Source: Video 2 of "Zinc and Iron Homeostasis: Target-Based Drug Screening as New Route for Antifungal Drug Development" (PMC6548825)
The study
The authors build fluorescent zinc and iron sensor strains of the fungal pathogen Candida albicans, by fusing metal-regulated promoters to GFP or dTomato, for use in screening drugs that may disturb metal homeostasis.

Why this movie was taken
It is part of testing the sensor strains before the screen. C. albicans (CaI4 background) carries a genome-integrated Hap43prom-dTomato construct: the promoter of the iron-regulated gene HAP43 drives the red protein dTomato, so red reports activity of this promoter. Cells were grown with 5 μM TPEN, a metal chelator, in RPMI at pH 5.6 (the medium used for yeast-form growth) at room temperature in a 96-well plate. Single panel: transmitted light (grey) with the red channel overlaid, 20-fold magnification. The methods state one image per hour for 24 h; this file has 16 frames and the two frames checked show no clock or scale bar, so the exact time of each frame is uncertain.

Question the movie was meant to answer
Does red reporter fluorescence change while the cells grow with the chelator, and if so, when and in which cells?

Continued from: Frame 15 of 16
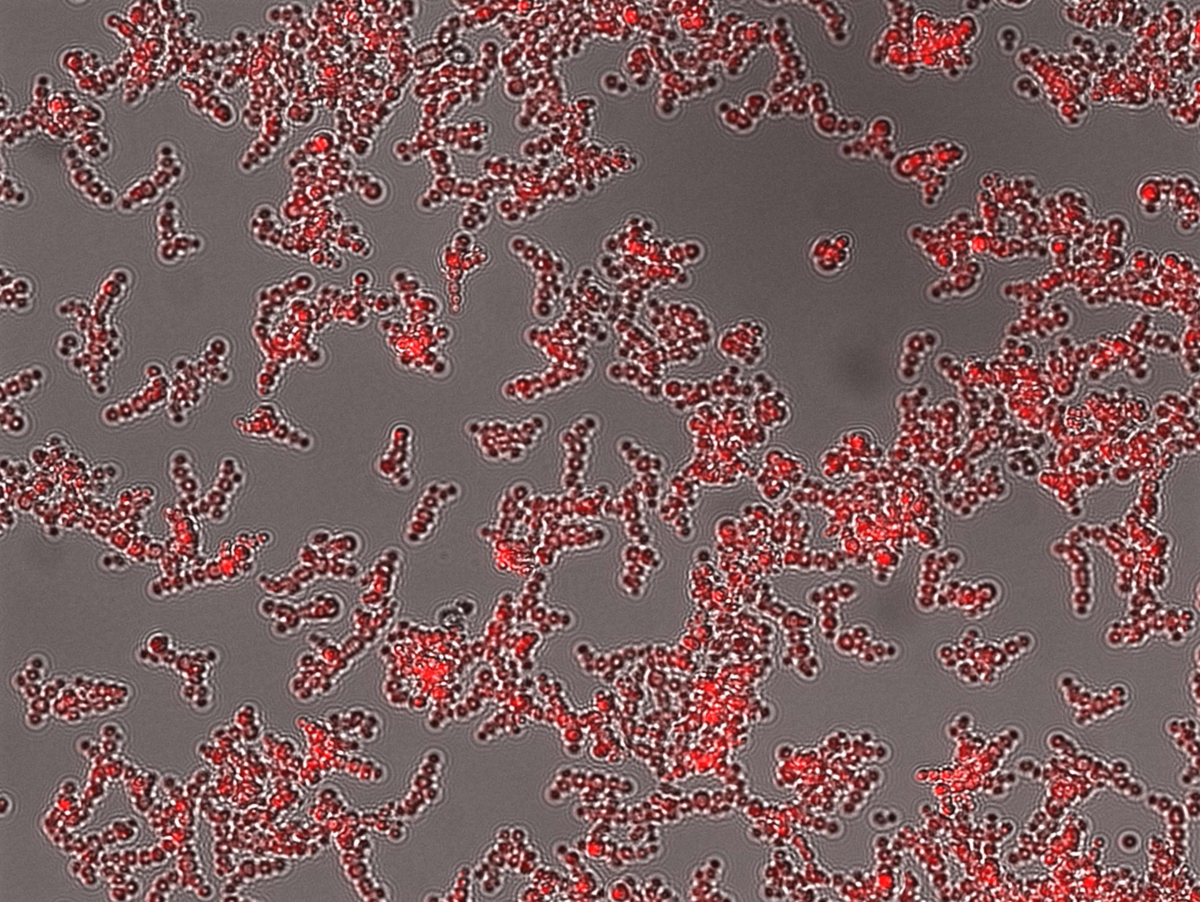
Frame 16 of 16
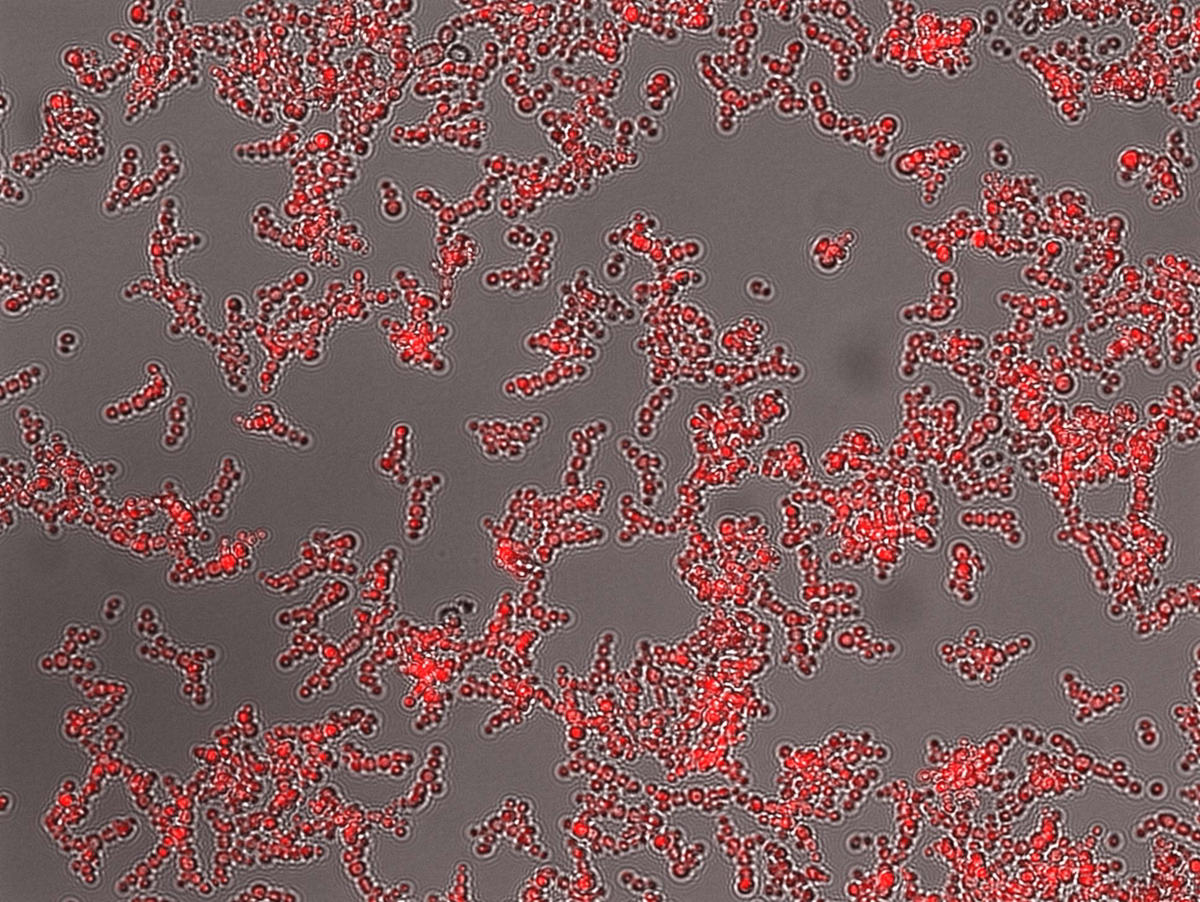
The HAP43 promoter probably stays active in most lineages to the end, with dTomato retained or still accumulating as the yeast bud. Cells look brighter even in short isolated chains that add few or no cells, so stacking cannot explain it all, but focus changes again and a late induction pulse is not established.

Much of the spatial change comes from loosely attached cells moving: a compact group opens into a zigzag chain reaching the colony below, while small pairs appear in open areas, probably detached or newly settled. The dark pair beside the bright cluster remains unlabelled, and a few other nearly dark cells lie among positive neighbours, so expression is not universal.

Across the movie, signal per cell area rises about eightfold, first in a subset and then in most lineages, without hyphal growth. In the companion movie without TPEN it doubles over the first four frames, as here, then falls to about a third of that peak as cells fill the field, so growth and crowding alone do not give the sustained rise. This fits TPEN lowering usable iron, but it is one well of each, and without metal rescue zinc limitation remains possible.

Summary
In iron-starved *Candida albicans*, Sef1 is known to induce HAP43, and Hap43 then restricts iron-consuming functions (PMC5717023). Here dTomato reports HAP43 promoter activity, with a lag for maturation and with retention because the protein is stable.

In frame 1 most yeast cells and small budding groups were nearly dark. dTomato rose in some tracked cells by frame 3, in more lineages by frame 5, and at least weakly in most by frame 9. It kept accumulating through frame 16: signal per cell area rose about eightfold while budding continued, so synthesis exceeded dilution. Single cells became branched chains and then merging microcolonies, helped by settling and drift of loosely attached cells. Growth was probably slower than without TPEN: from frame 4 to 9 cell-covered area doubled here but tripled in the untreated companion movie. No general switch to hyphae occurred; attached chains form without TPEN too.

If frames were hourly, the rise was visible by about 2 h and widespread by about 8 h. With 16 frames and no clock, these times are tentative.

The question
Yes, reporter fluorescence increases while the cells grow with TPEN. It appears first in a subset (frames 3–5), then in most lineages (frames 9–11), and is strongest overall in frame 16. Isolated chains brighten too, so stacking cannot explain the whole rise. Expression remains unequal: a few cells stay nearly dark, and many terminal buds are dimmer than older cells.

The untreated companion movie shows which part goes with TPEN. The rise over the first four frames is the same size without it. After that, total reporter nearly levels off in untreated cells, so signal per cell area falls to about a third of its peak as they fill the field, while with TPEN it keeps climbing. The sustained rise is therefore linked to TPEN and not to crowding or growth alone. Slower dilution adds to it but cannot explain the growing total. Limits remain: one well of each, frames matched only by number, and no metal rescue or constitutive reporter. Iron limitation is thus not separated from zinc limitation; a companion zinc-responsive reporter (ZRT2 promoter-GFP) also brightens in TPEN, though no untreated version of it was available. Per-cell timing is blurred by overlap, movement and focus changes.

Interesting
1. The promoter seems to turn on early with or without TPEN, but only untreated cells then stop accumulating reporter. Perhaps the move into RPMI briefly lowers usable iron, and untreated cells restore it by uptake, while chelated cells cannot. The two-phase divergence is clear, the mechanism a guess. Test by adding iron or zinc back at frame 4, and by preculturing cells in RPMI.

2. A large round cell, about twice the usual yeast diameter and present from frame 1, brightens about tenfold without an obvious bud, then is replaced by a shrunken dark body by frame 15; another swollen cell became an unlabelled outline by frame 5. Zinc-starved *C. albicans* elsewhere forms enlarged "Goliath" cells, seen from day 1 (PMC5694484), but this one predates most of the exposure. Lysis is probable, Goliath identity a guess. Test with chitin and viability stains, and by varying preculture zinc.

3. Neighbours differ strongly: one round cell stays intensely positive through movement, while a dark pair stays unlabelled. Untreated cells also include a few bright ones, so TPEN is not needed for such differences. Inherited iron reserves, chelator uptake or death could contribute. The heterogeneity is clear, its origin uncertain. Track lineages with a constitutive second reporter, an iron probe and a viability dye.

